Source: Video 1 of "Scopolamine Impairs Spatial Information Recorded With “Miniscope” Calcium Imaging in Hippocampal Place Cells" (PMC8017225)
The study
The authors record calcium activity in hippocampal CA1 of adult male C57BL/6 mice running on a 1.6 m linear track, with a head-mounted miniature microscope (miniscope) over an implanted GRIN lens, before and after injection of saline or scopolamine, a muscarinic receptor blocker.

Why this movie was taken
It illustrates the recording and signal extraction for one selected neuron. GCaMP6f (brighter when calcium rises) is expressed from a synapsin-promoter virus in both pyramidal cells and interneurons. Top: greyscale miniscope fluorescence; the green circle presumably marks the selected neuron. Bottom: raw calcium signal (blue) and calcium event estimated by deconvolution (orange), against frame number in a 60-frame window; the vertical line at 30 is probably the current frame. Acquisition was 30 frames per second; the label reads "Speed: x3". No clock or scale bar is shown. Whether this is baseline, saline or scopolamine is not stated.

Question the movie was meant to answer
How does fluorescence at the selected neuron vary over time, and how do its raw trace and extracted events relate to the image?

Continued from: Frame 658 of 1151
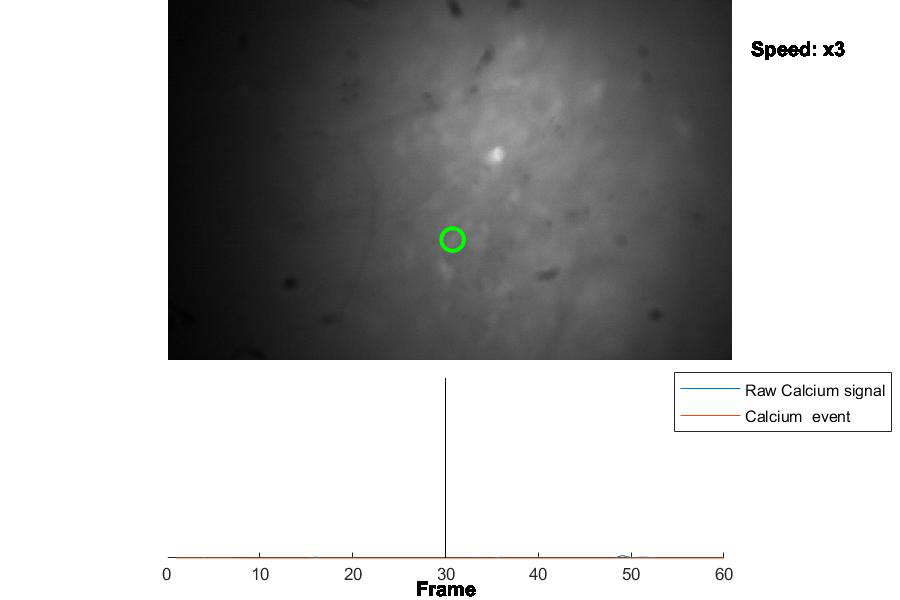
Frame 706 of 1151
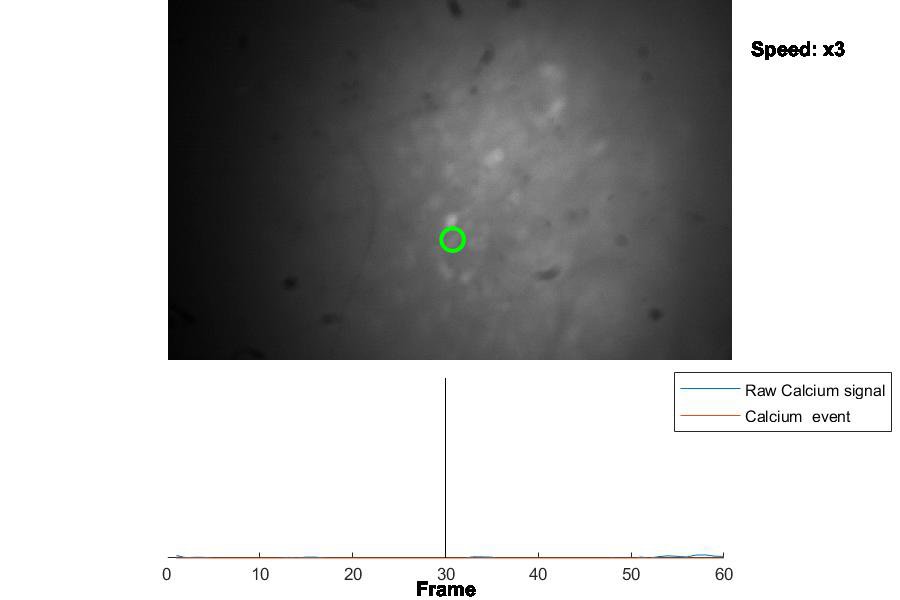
A scattered group of CA1 cells is recruited around the selected neuron, which again does not visibly join. Two somata on the active side brighten faintly by frame 666; by frame 674 cells above, beside and below the selected neuron are bright as well. Most then fade, but one farther above peaks around frames 682 to 690, and the soma touching the selected cell's upper side follows, strongest near frame 698. Near-coincident onsets in separate places, with no broad front, fit shared excitation reaching a subset of cells, followed by staggered individual firing; chance overlap is less likely for so many cells. The soma already active at the start dims slowly, consistent with calcium clearance, perhaps with continued spiking.

The selected neuron's tiny raw bump passes around frame 677, during this burst. That makes neighbour light or weak input plausible alongside noise, but its soma stays indistinct and deconvolution assigns no event. The touching neighbour's later brightening barely affects the trace, again suggesting good separation. Another low rise, without an event, lies over 20 frames ahead.

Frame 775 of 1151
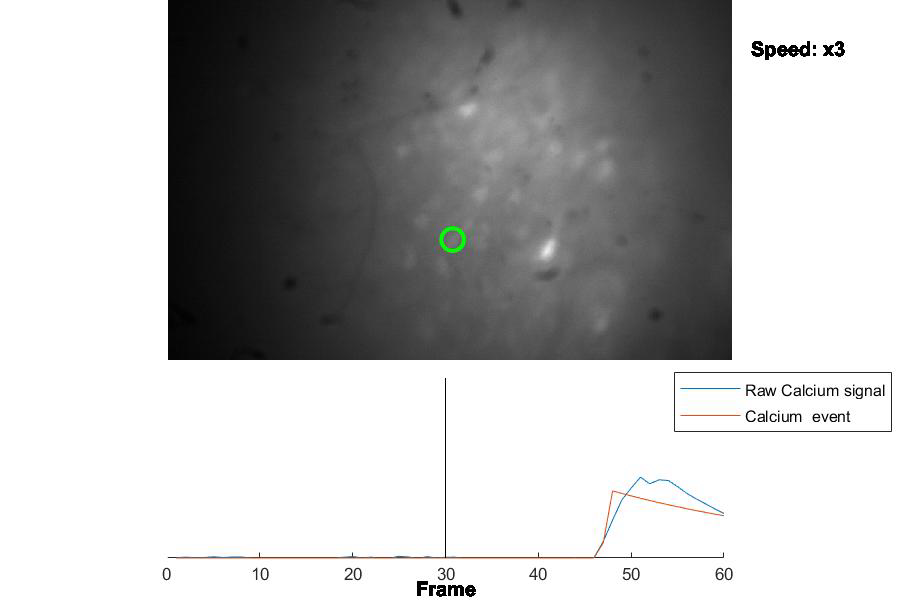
CA1 passes from individual firing through a brief lull into another scattered burst, which the selected neuron has not joined, while another weak diffuse front moves along the far edge of the field. That glow rises at the lower corner from about frame 710 and is passing up the edge by the end, on the path the first front took; it probably comes from out-of-focus cells and neuropil. The soma touching the selected neuron loses about two thirds of its signal by frame 717, while one near the top edge brightens and then fades. Few somata stand out by frame 741. A small set, including one below and beside the selected cell, flares by frame 752 and is mostly dim by 763. By frame 775 different somata are lit across the active side, strongest beside the dark, vessel-like streak. They light in separate places rather than in the order a front would give, so shared excitation of a new subset is plausible, though the passing front or independent bursts could contribute.

The selected neuron's low raw plateau passes around frames 728 to 741, within the lull, so neighbour light is an unlikely source; noise or background error fits better. A real transient lies ahead, starting about 16 frames from now. Its raw signal climbs for some five frames and holds a double peak, probably from repeated spikes, while the event curve peaks earlier and decays smoothly.

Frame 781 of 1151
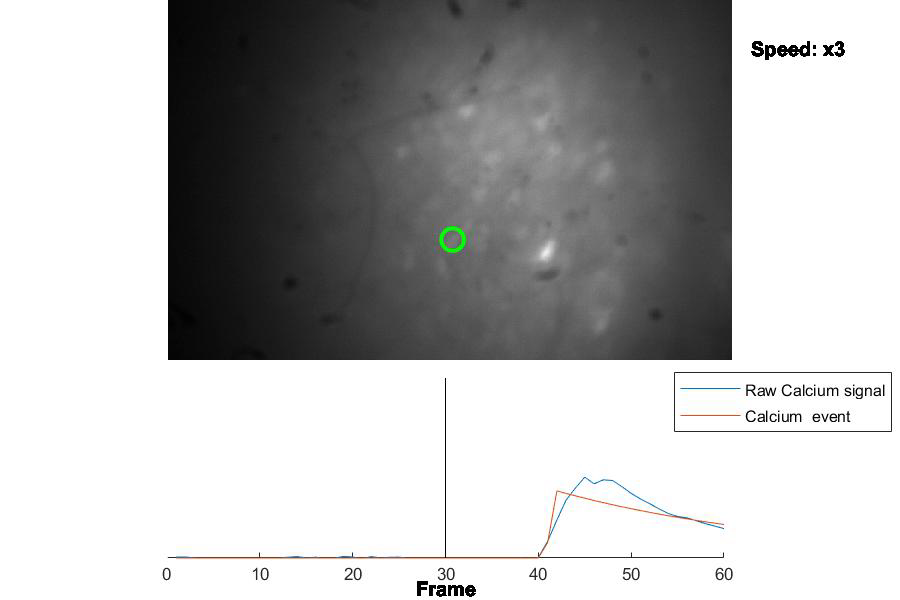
The scattered CA1 burst persists with little turnover, and the selected neuron still has not joined it. The strongest soma, beside the dark, vessel-like streak, holds most of its brightness over these few frames, as expected from slow GCaMP6f decay or continued spiking. One soma on the upper active side emerges from the haze by frame 779, while the cell near the streak's upper end dims slightly. This late recruit suggests staggered firing within the group, and no front links the cells, though the weak glow still moves along the far edge.

The selected neuron's trace is flat and its soma indistinct; its transient starts about 10 frames ahead, so it will fire after this group's onset. More of its decay is now visible: the raw signal halves about 11 frames after its first peak and falls below the event curve, which takes roughly 18. This again suggests that the model assumes slower clearance than the cell shows.

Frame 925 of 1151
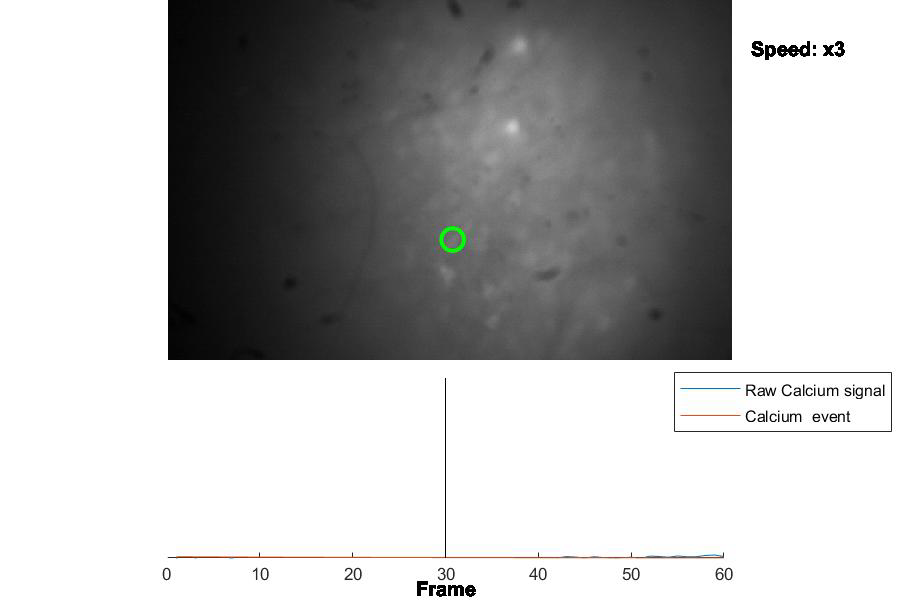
The selected neuron fires its predicted burst as the surrounding group winds down, then clears its calcium and stays silent. Its trace rises from about frame 791 to a double peak near 796 to 799, when its soma and the same thin process seen in its previous burst visibly brighten; the bright soma beside the vessel-like streak has dimmed to a remnant by 805. Firing more than 10 frames after that group was lit fits its own delayed drive better than a shared synchronous trigger. The raw signal reaches half its peak near 807, about 0.4 s after the first peak if each trace frame is one 30-per-second acquisition, plausible for GCaMP6f. It then slows into a tail that lasts past 853, probably from buffered calcium or a few extra spikes; the event curve again lingers above it.

The weak front continues up the far edge, brightest about halfway up near 829, when few sharp somata are lit. Two neighbouring somata just inside it are bright by 845 to 853, a scattered set on that side is lit at 877, and most have faded by 901. The front may have recruited these cells, but they do not light in a clear order and independent firing remains possible. By 925 a soma well above the selected neuron is bright, another near the top edge has rebrightened, and a faint one lies just below the selected neuron. Only a tiny raw rise without an event lies ahead.

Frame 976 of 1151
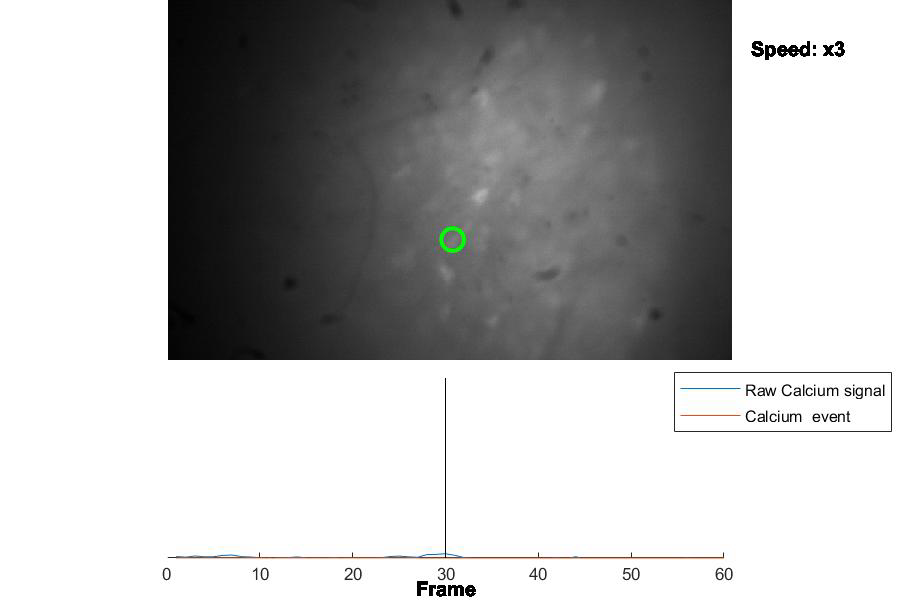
CA1 goes through a run of brief bursts and then another scattered group activation, while the selected neuron still shows no burst. The bright soma well above it fades into the haze by about frame 951 as its calcium is cleared, and one above and beside the selected neuron is lit only around 942. The soma just below the selected cell and another near the lower edge burst together twice: both peak near 929 to 933, dim by 951, and peak again near 961 to 965. This recovery suggests two separate bursts rather than one prolonged calcium load, and the repeated pairing suggests that the two cells share an input.

By 976 several separated somata, absent or faint at 967, are lit above and beside the selected neuron. Their near-coincident onset without a front again fits brief shared excitation of a subset.

The selected neuron's small raw rise at 976 coincides with this group, but it drops within about two frames, faster than GCaMP6f normally clears. Leaked light, motion or noise therefore seems likelier than firing, and deconvolution assigns no event.

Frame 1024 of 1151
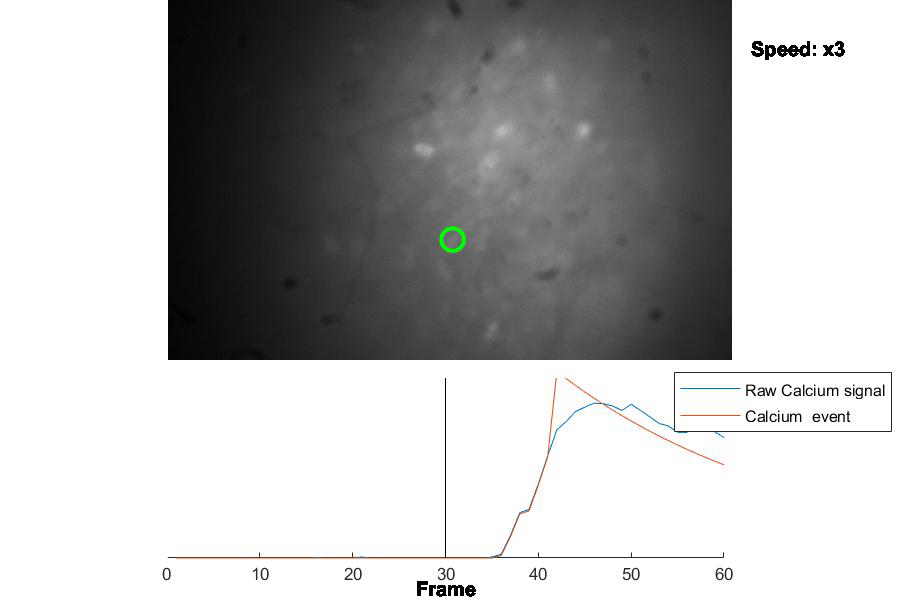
CA1 falls into a near-complete lull, then a new group of cells fires, while the selected neuron stays silent. The somata lit at the start fade first: the one above the selected neuron has dimmed sharply by frame 984, while the one below it lingers until about 1000. Two somata well above the selected neuron then emerge faintly by 1008. By 1016 they are intense and others to the side and nearer the top edge have joined; by 1024 one between them and the selected neuron and one near the lower edge follow. This staggered, scattered recruitment without a broad glow again fits shared drive to a subset better than a wave.

The selected neuron's next transient starts about six frames ahead, after this group, and climbs in steps over some ten frames to a sustained top, probably from repeated spikes. The event curve overshoots, then drops below the raw signal, reversing its earlier lingering: here continued firing or slow clearance outlasts the model's decay.

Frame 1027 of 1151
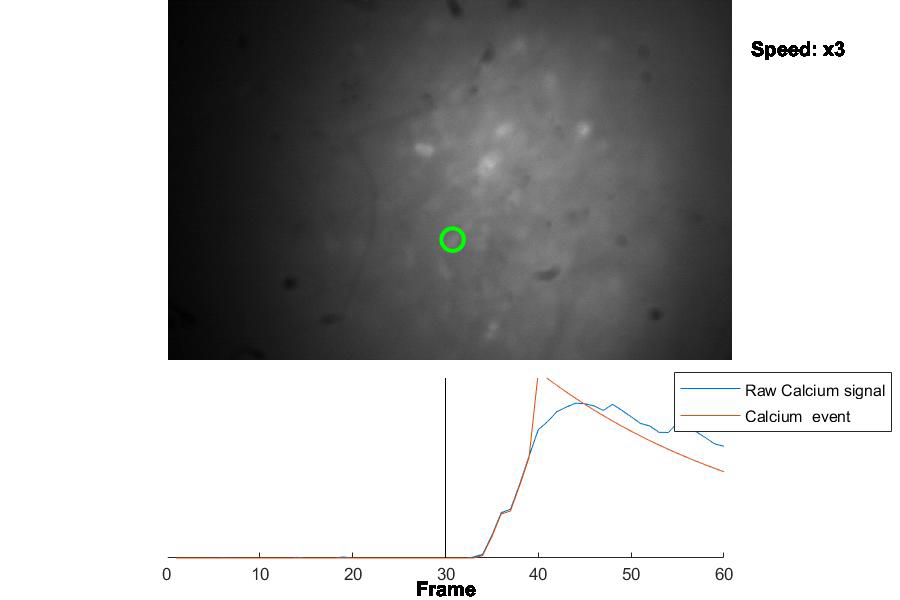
The scattered CA1 group is already turning over: the soma between the upper cells and the selected neuron is still taking up calcium and becomes the brightest, while the upper soma next to it dims and the soma farther to the side and the one near the top edge weaken slightly. Over only three frames this fits staggered bursts, with early cells entering clearance as a later one keeps firing. The late cell lies closer to the selected neuron, which will fire next, but there is no spreading glow between them, so sequential drive rather than a wave is the likelier guess.

The selected neuron is still silent, its soma indistinct and its trace flat, with onset now about four frames ahead. More of its coming decay is visible: 16 frames past its peak the raw signal still holds roughly 70%, after a small rebound, whereas the previous two bursts halved in about 8 to 11 frames and the first in 16. Additional spikes probably sustain it, since the same cell cleared calcium faster in those bursts.

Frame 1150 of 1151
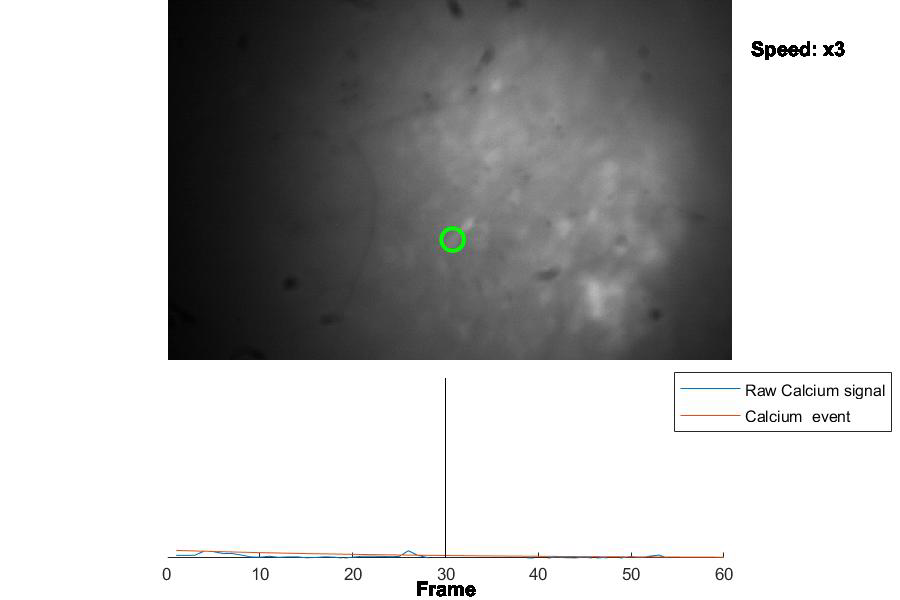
The selected neuron fires its largest burst yet, about twice the size of the previous two, then clears it while a local, wave-like activation starts elsewhere in CA1. Its soma is plainly bright at frame 1047, faint at 1068 and lost by 1089. After a small rebound near 1052, which supports added late spikes, the raw signal halves in roughly 15 frames and then follows the event curve closely, so the model's slow decay fits better here than in the previous two bursts. The smaller first transient also decayed this slowly, so a large calcium load cannot be the whole reason.

A patch near the lower edge of the active side is lit at 1047, weakens, then regrows and flares from about 1095 across many cells with diffuse glow, probably including neuropil. By 1129 activity extends upward along that side; by 1150 the origin dims as scattered somata brighten farther in, including one touching the selected cell. This spread resembles the first front, so an aberrant calcium wave is plausible, although recurrent or moving synaptic drive could also produce it. The selected neuron fired well before the flare and has not joined: its brief raw blip near 1146 has no event.

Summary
CA1 neurons brighten when spiking lets calcium in, which binds GCaMP6f, and dim as calcium is cleared. Over this movie, most cells were silent most of the time, and changing small groups fired in turn, with lulls between. The selected neuron followed this sparse pattern, with four clear transients: one peaking near frame 180, a stepped one from about 452, a double-peaked one from about 791 and the largest from about 1031. The first was slightly smaller than the next two, and the last about twice their size. Each rose over roughly 4 to 10 frames and decayed more slowly, as expected from calcium entry during a burst followed by clearance. A close neighbour could fire alone (frame 337), and scattered groups lit together without the selected cell (418, 706, 976). Three times, activity spread through tissue: a strong front that ran along the far edge from about frame 60, turned inward and reached the top edge by 225; a weak one along the same edge from about 710 to 830; and a local flare from about 1095, still spreading at 1150. Mouse position, behaviour and drug condition are not shown, so place coding and muscarinic effects cannot be judged.

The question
Partly answered. The selected neuron's fluorescence stays near baseline for long stretches, broken by brief transients. Its raw trace follows the image closely: soma brightness and trace rise and fall together at the centre line (correlation about 0.93), and the soma stands out by about a fifth above its surroundings in the first three transients and more in the last. A thin process leading from the soma, probably a dendrite, brightens with it (459, 797), which supports real firing. The trace ignores the bright neighbour at 337, so it has probably been separated from other cells' light. Extracted events mark onsets well (window at 781) and omit small bumps, but they follow a modelled decay that can outlast the signal (487 to 553). They are not spike times. Without electrical recording, missed spikes and false rejections cannot be counted.

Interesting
1. The first front covered about 33 soma diameters in some 165 frames, with a bright zone about 10 somata across. This could be an aberrant wave linked to viral calcium-indicator expression, or moving synaptic drive. The spread is fairly certain, its cause uncertain. The reported waves are 200 to 300 µm wide and move at 5 to 25 µm/s (PMC11265795). Taking a soma as about 15 µm and 30 frames per second, this front has a comparable width, but at roughly 90 µm/s it is several times faster. Measure speed with a scale and clock, lower the viral dose, and record field potentials.

2. Separated cells repeatedly lit within a few frames (418, 706, 976), and one pair burst together twice (929 to 933 and 961 to 965), suggesting brief shared excitation. Moderately sure; chance overlap remains possible for the larger groups. Compare coincidence counts with time-shuffled traces, and align events to running, pauses and ripples.

3. The selected neuron's raw signal halved about 8 to 11 frames after the peak of its second and third transients, but took about 16 after the first and 22 after the largest. Because the smallest transient was also slow, a larger calcium load cannot be the only cause; continued spiking is likelier, and light from the passing front could have stretched the first. The difference is clear, the cause a guess, from few events. Combine imaging with electrical recording, evoking bursts of known spike number.

